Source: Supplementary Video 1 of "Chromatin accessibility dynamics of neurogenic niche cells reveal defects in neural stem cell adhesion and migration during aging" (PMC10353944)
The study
The authors compare neural stem cells from the subventricular zone, a neurogenic niche of the adult brain, of young and old mice. They profile chromatin, then test adhesion and movement in culture and in the brain, and test a drug that inhibits the kinase ROCK.

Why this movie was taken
It belongs to the live-imaging migration assay. It shows activated neural stem cells and neural progenitor cells (a mixed proliferative culture) from old (20-24 months) male C57BL/6 mice, on a poly-D-lysine-coated plate. The caption names no drug, so this is taken to be the untreated (water vehicle) member of a pair with a ROCK inhibitor movie. Live cells were sorted onto the plate and imaging began at once. Single panel: phase contrast (grey-teal) with red Syto64, a cell-permeant nucleic acid stain used for tracking. 20x objective, one frame every 30 min for 20 h; clock at bottom right. Scale bar 50 µm.

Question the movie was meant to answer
How do individual cells from old mice behave and move on this surface over 20 h?

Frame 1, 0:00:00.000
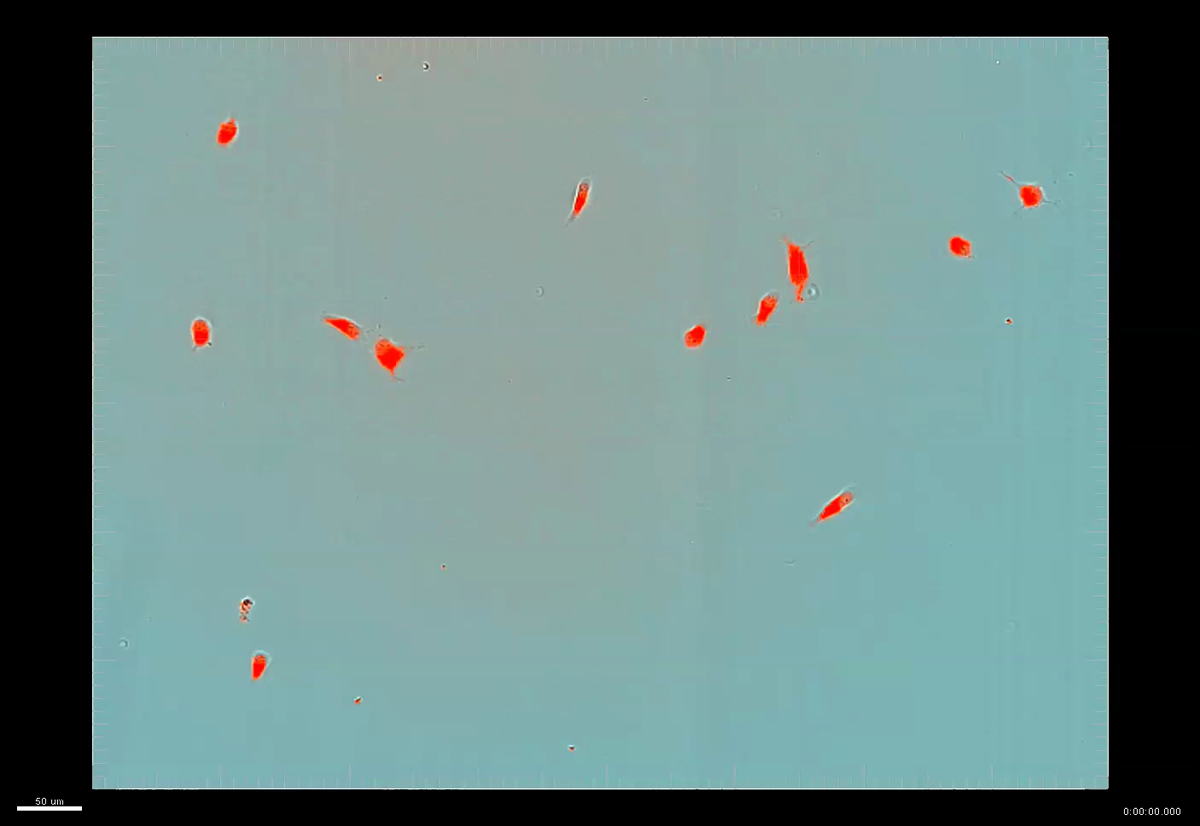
These are proliferative neural stem and progenitor cells from old mice, taken out of their niche so that each must adhere, polarise and crawl on its own. In the adult brain, activated stem cells in the subventricular zone divide to give progenitors and then neuroblasts, which migrate toward the olfactory bulb. Crawling generally needs actin-driven protrusion at the front, adhesion to the substrate, and actomyosin contraction to pull the rear free. ROCK promotes that contraction and stabilises adhesions, so it can help or hinder movement. Poly-D-lysine holds cells mainly by charge, so the assay probes how aged cells balance grip against traction, largely without niche cues.

At clock zero, about a dozen cells lie mostly well separated, so most movement should be cell-autonomous, although two close pairs could interact. Most seem already attached: several are spindle-shaped with a tapered end, two or three extend thin processes in several directions, and others are compact, perhaps less spread or less polarised. This variety may reflect the mixed culture or different stages of spreading. Syto64 fills much of each cell body, consistent with a large nucleus plus cytoplasmic RNA. One dark, granular body is probably a dying cell or its remains. Tapering suggests an axis, but one frame cannot show direction or motility.

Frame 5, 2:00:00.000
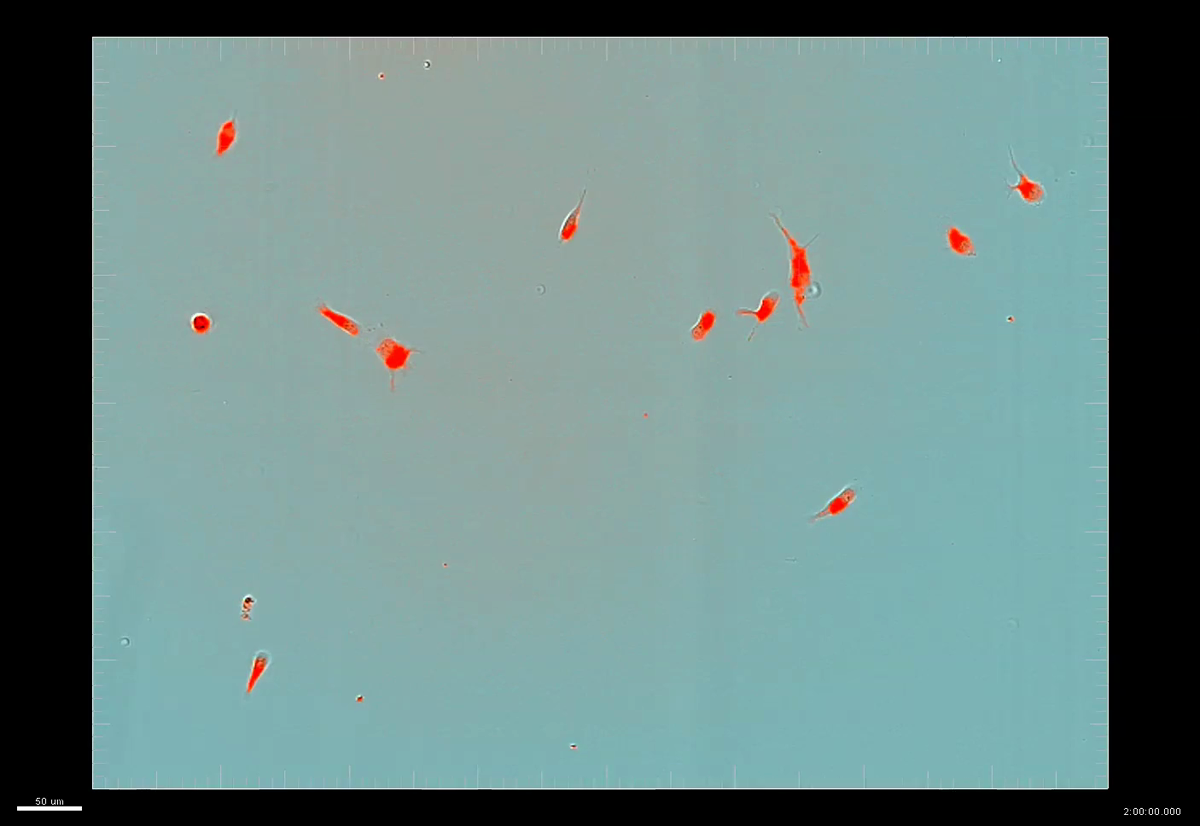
Over these two hours the cells mostly explore with protrusions, and few carry their bodies far. The large multipolar cell lengthens a process at each end, and its smaller neighbour draws out one process that has become two diverging branches by 2 h, yet both bodies stay almost in place. Actin, probably with microtubule support, is extending these processes, but opposing attachments or weak traction may prevent net movement.

One spindle cell does travel, its body moving roughly 20 µm toward its originally tapered end. A thin tail now stretches back to near where its rear began, suggesting that rear adhesions have not let go. Slow release of this kind could reflect poor contractile detachment or simply strong charge-based grip. The compact cell nearest the branching one elongates and shifts about 10 µm.

Another isolated cell abruptly becomes round with a bright phase rim in the last half hour. It may be entering mitosis, but detachment or early death would look similar; later frames should decide.

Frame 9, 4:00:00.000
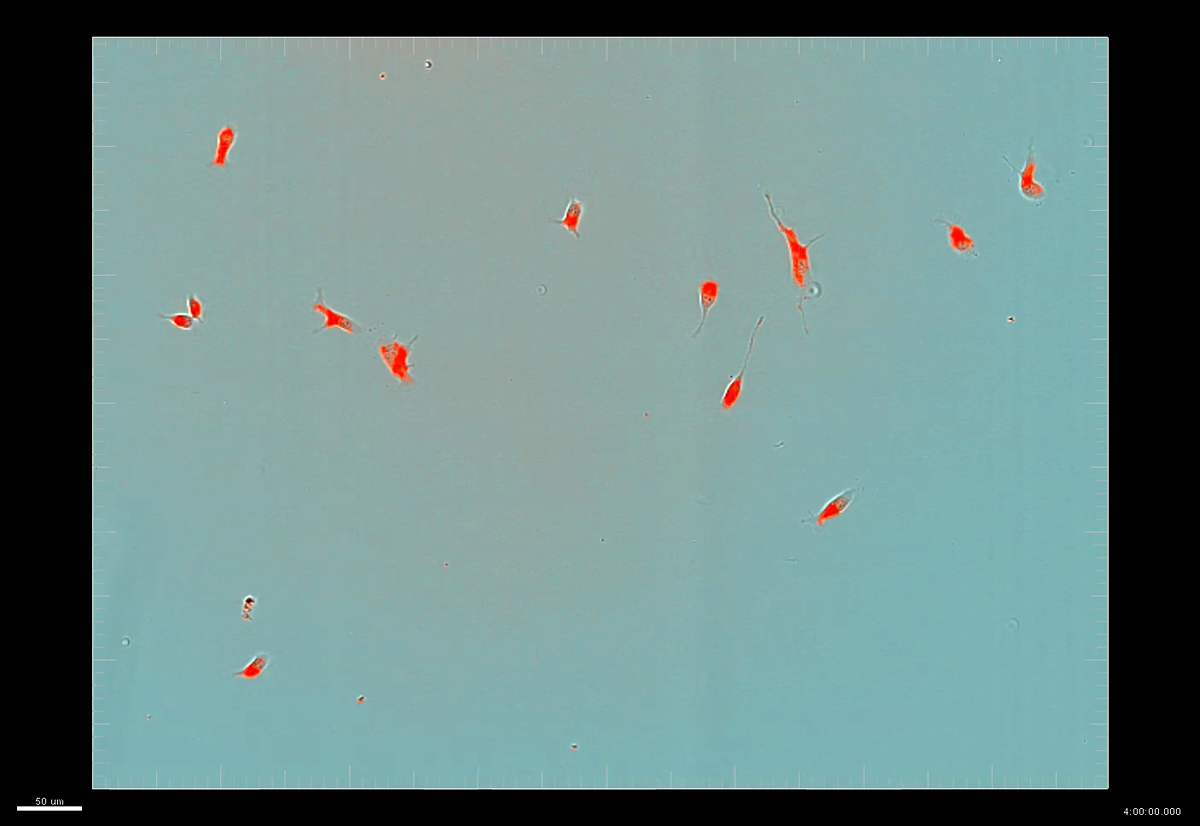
The rounded cell was in mitosis, so part of this aged population is still cycling. By 2:30 it looks two-lobed, by 3:00 two daughters lie side by side, and by 4:00 they remain adjacent but have re-elongated, one with a fine process.

The branching cell resolves its competing fronts and then jumps. One branch lengthens into a leading process of roughly 65 µm while the other withdraws; its body barely advances until 3:30, then covers about the same distance by 4:00, leaving a thin tail back to its former site. This resembles the saltatory movement of migrating neuroblasts, where actomyosin and microtubule motors haul the nucleus along an anchored leading process. That machinery is probably at work here.

The spindle cell that travelled earlier instead backs nearly 20 µm into its tail, which thickens, then partly returns and puts out new short protrusions. Its polarity was therefore reversible; tension in a held tail or renewed protrusion from it could each have drawn the body back. The neighbouring compact cell moves about 25 µm, also trailing a tail. The large multipolar cell remains anchored.

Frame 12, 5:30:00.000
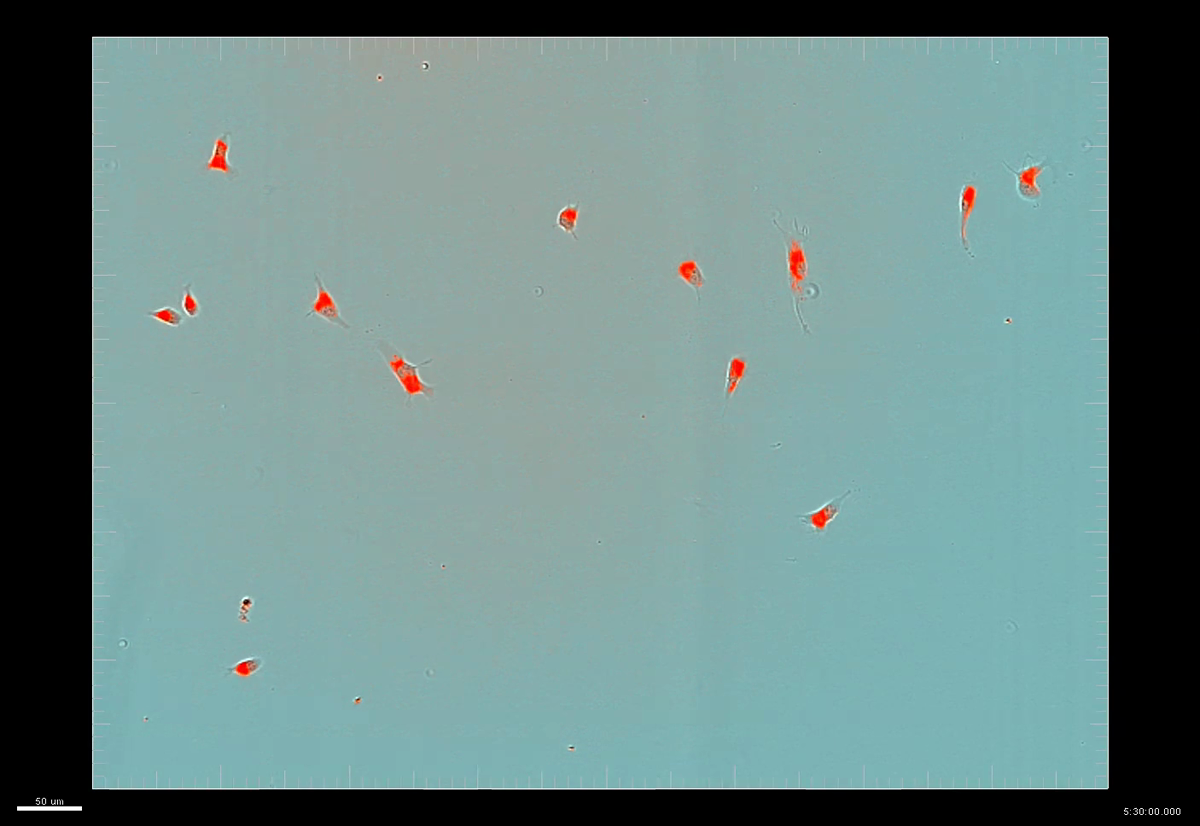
Several cells are now exchanging front for rear, and because of this much of their crawling adds little net displacement. The cell that made the long jump advances another 10 µm or so by 4:30, then reverses: its tail shortens while the body moves nearly 30 µm back along it, leaving a short, thin process toward its former front. The tail probably kept its grip while the leading adhesions yielded, so actomyosin tension pulled the body backward, as in the earlier reversing spindle cell.

The compact neighbour releases instead. Its tail disappears between 4:30 and 5:00, and the cell turns and moves about 20 µm. A cell farther off elongates and travels nearly 30 µm, trailing a fresh tail, so aged cells can still polarise and translocate.

The mitotic daughters separate slightly, mainly because one moves outward. Another close pair also diverges; mutual repulsion or chance could explain it. The large multipolar cell withdraws and remodels one long process, yet its body stays anchored.

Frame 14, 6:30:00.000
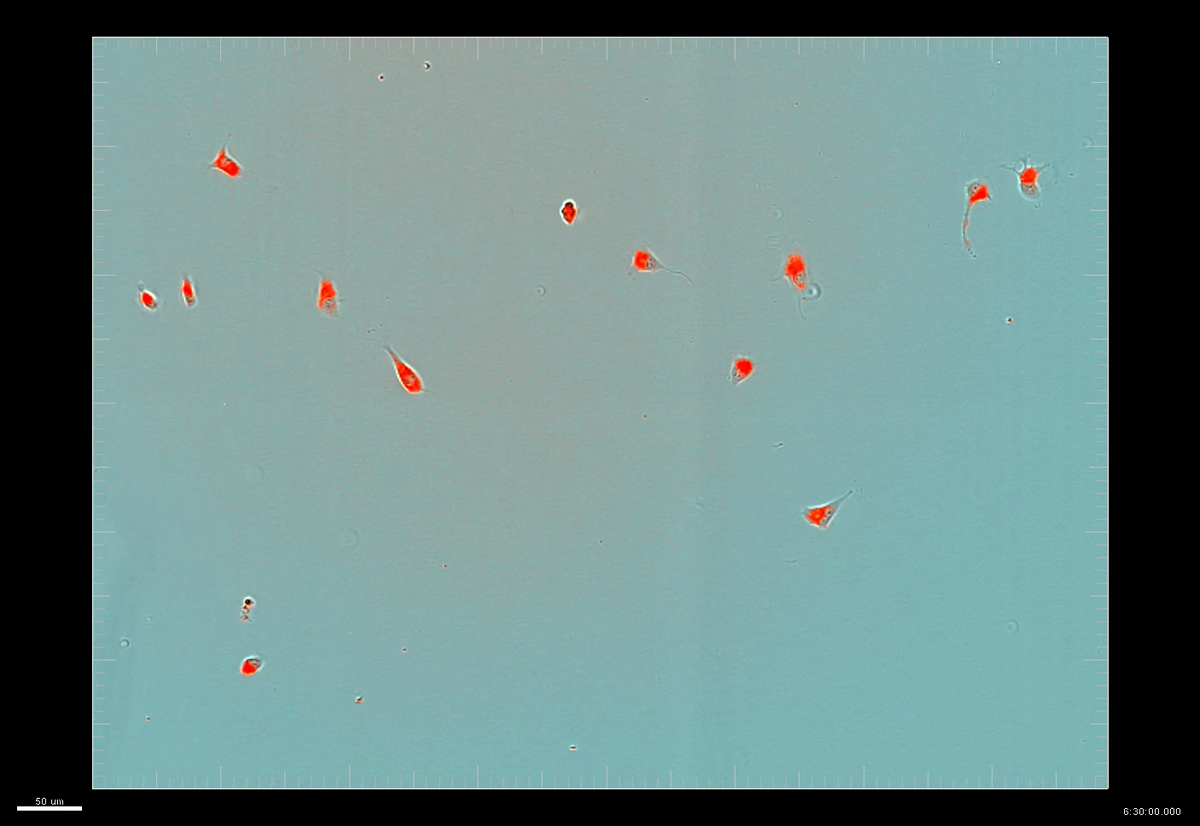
Retraction dominates this hour, and most cells simplify their shape instead of gaining ground. An anchored cell withdraws most of the long processes at both ends, while its body hardly shifts. A large cell with several protrusions passes through a three-cornered shape by 6:00 and keeps just one tapered process by 6:30. Actomyosin contraction and loss of weaker adhesions could explain both, but the second cell's new axis has not yet produced travel.

One cell does migrate, advancing about 35 µm, faster in the second half hour, while its rear stays gripped near the starting point and draws out into a thin tail. Another widens toward its neighbour as its tail end holds fast, again placing the limit at rear release.

The mitotic daughters keep separating, from about 20 to over 30 µm.

An isolated cell rounds up, loses its process and by 6:30 is compact, with a bright rim and a dark cap. The dark cap hints at death, but mitotic rounding remains possible.

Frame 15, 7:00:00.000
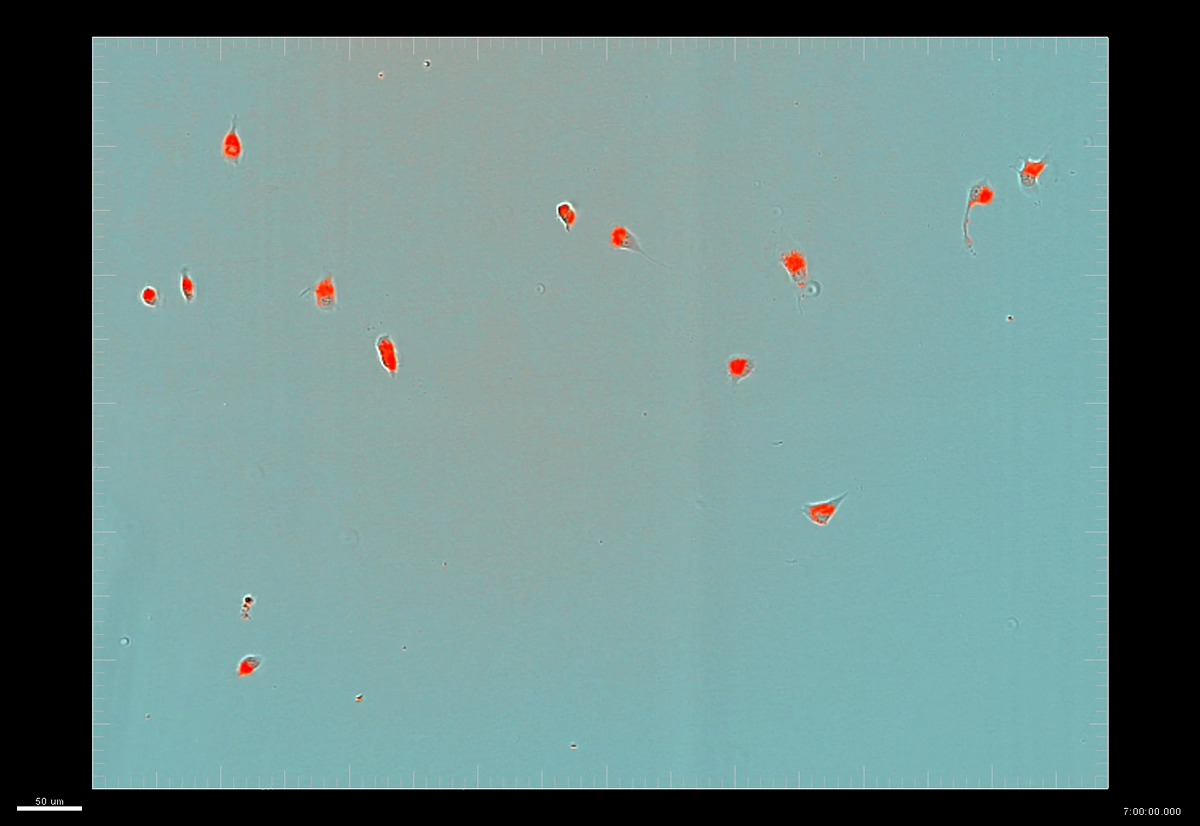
One migratory cell partly frees its rear while another contracts onto a held process. The tailed cell moves about 25 µm away from its tail, which stays some 25 µm long but thins as its tip slides forward about 20 µm, so rear adhesions are probably yielding to the pull. Its Syto64-rich cytoplasm lies ahead of the nucleus, visible in phase as a paler disc with dark spots, probably nucleoli. These old cells can therefore release and move at nearly 50 µm per hour in bursts.

Well away from it, the teardrop-shaped cell draws its body about 20 µm toward its tapered end, which barely shifts, and ends short and bright-rimmed with only a spike at its former blunt end. Contraction onto an anchored process would do this, as in the earlier reversals, but so would rounding before mitosis. A third cell narrows from three-cornered to spindle-shaped and advances about 15 µm along its thin process.

The mitotic daughters stop separating, and one rounds. The dark-capped cell stays compact with a short stub, but now looks two-toned, a dark rounded part set against a brighter one; cleavage and a dying portion are both possible. Most other cells barely move.

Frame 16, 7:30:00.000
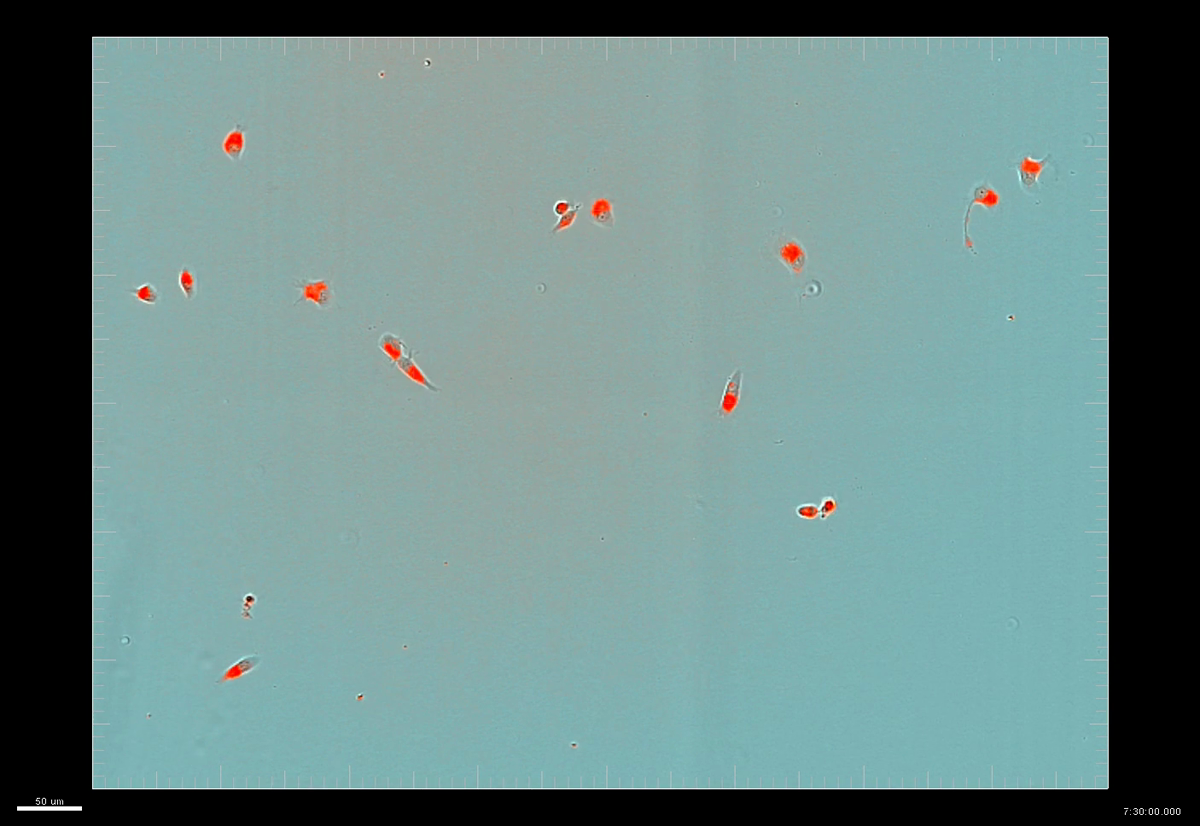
Division dominates this half hour: two cells each give way to two adjoining Syto64-positive bodies, so cycling among these aged cells is not limited to the first mitosis. The bright-rimmed, elongated cell becomes two cells end to end, already spreading and tapered, so its contraction was probably part of mitotic rounding. The dark-capped cell resolves into a round body touching a spindle-shaped one. Division is the likelier reading, although a live cell pulling away from a dying one remains possible. Mitotic cells usually dismantle most adhesions, then rebuild them, so division interrupts crawling and resets polarity.

A third, spread, three-cornered cell draws into two compact, bright-rimmed bodies joined by a narrow neck, both with Syto64 signal. It may have divided between frames, or may be rounding up with one lobe still held at its former tail.

Elsewhere, the tailed migrating cell moves about 25 µm and its tail disappears, indicating that its rear adhesions finally let go. Another cell elongates into a spindle as its body shifts a similar distance. The earlier daughter that rounded has flattened and tapered again, so its rounding was transient.

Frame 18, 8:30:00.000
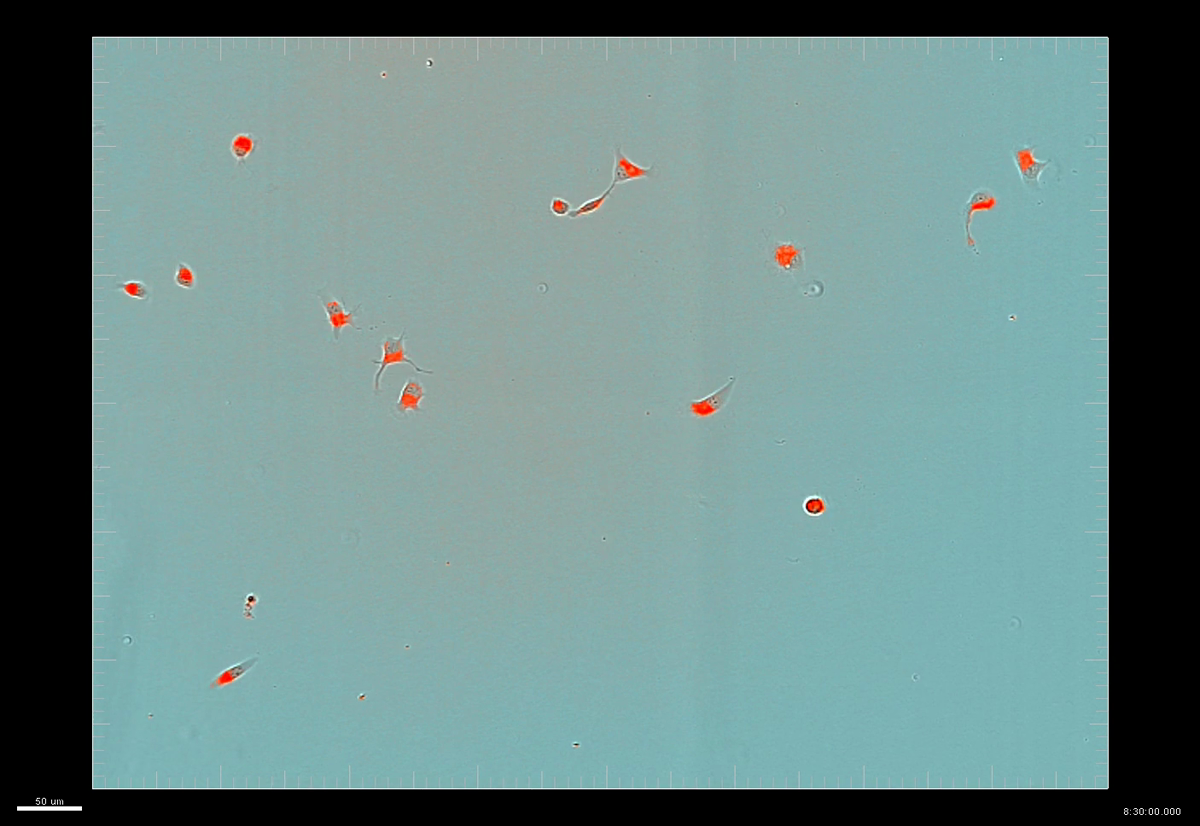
Contact between cells now seems to shape movement. The spindle-shaped partner of the dark-capped pair becomes joined by a thin process to a neighbour that travels about 35 µm away, mostly in the first half hour. By 8:30 the spindle is stretched along this link and has shifted over 20 µm, while its round partner stays put and Syto64-positive. Neuroblasts migrate in chains in the brain, but here the spindle may be crawling along its neighbour or simply being towed.

The end-to-end daughters spread with several short protrusions, then separate; one extends two long, curved processes, so each rebuilds its own polarity. A cell near them advances about 25 µm, and another moves about 20 µm with its tapered rear still gripped.

The dumbbell-shaped cell draws its two bodies together by 8:00 and is a single bright-rimmed sphere by 8:30. It was therefore probably rounding with one lobe late to let go, and the smooth sphere suggests entry into mitosis, although failed cytokinesis would also leave one body.

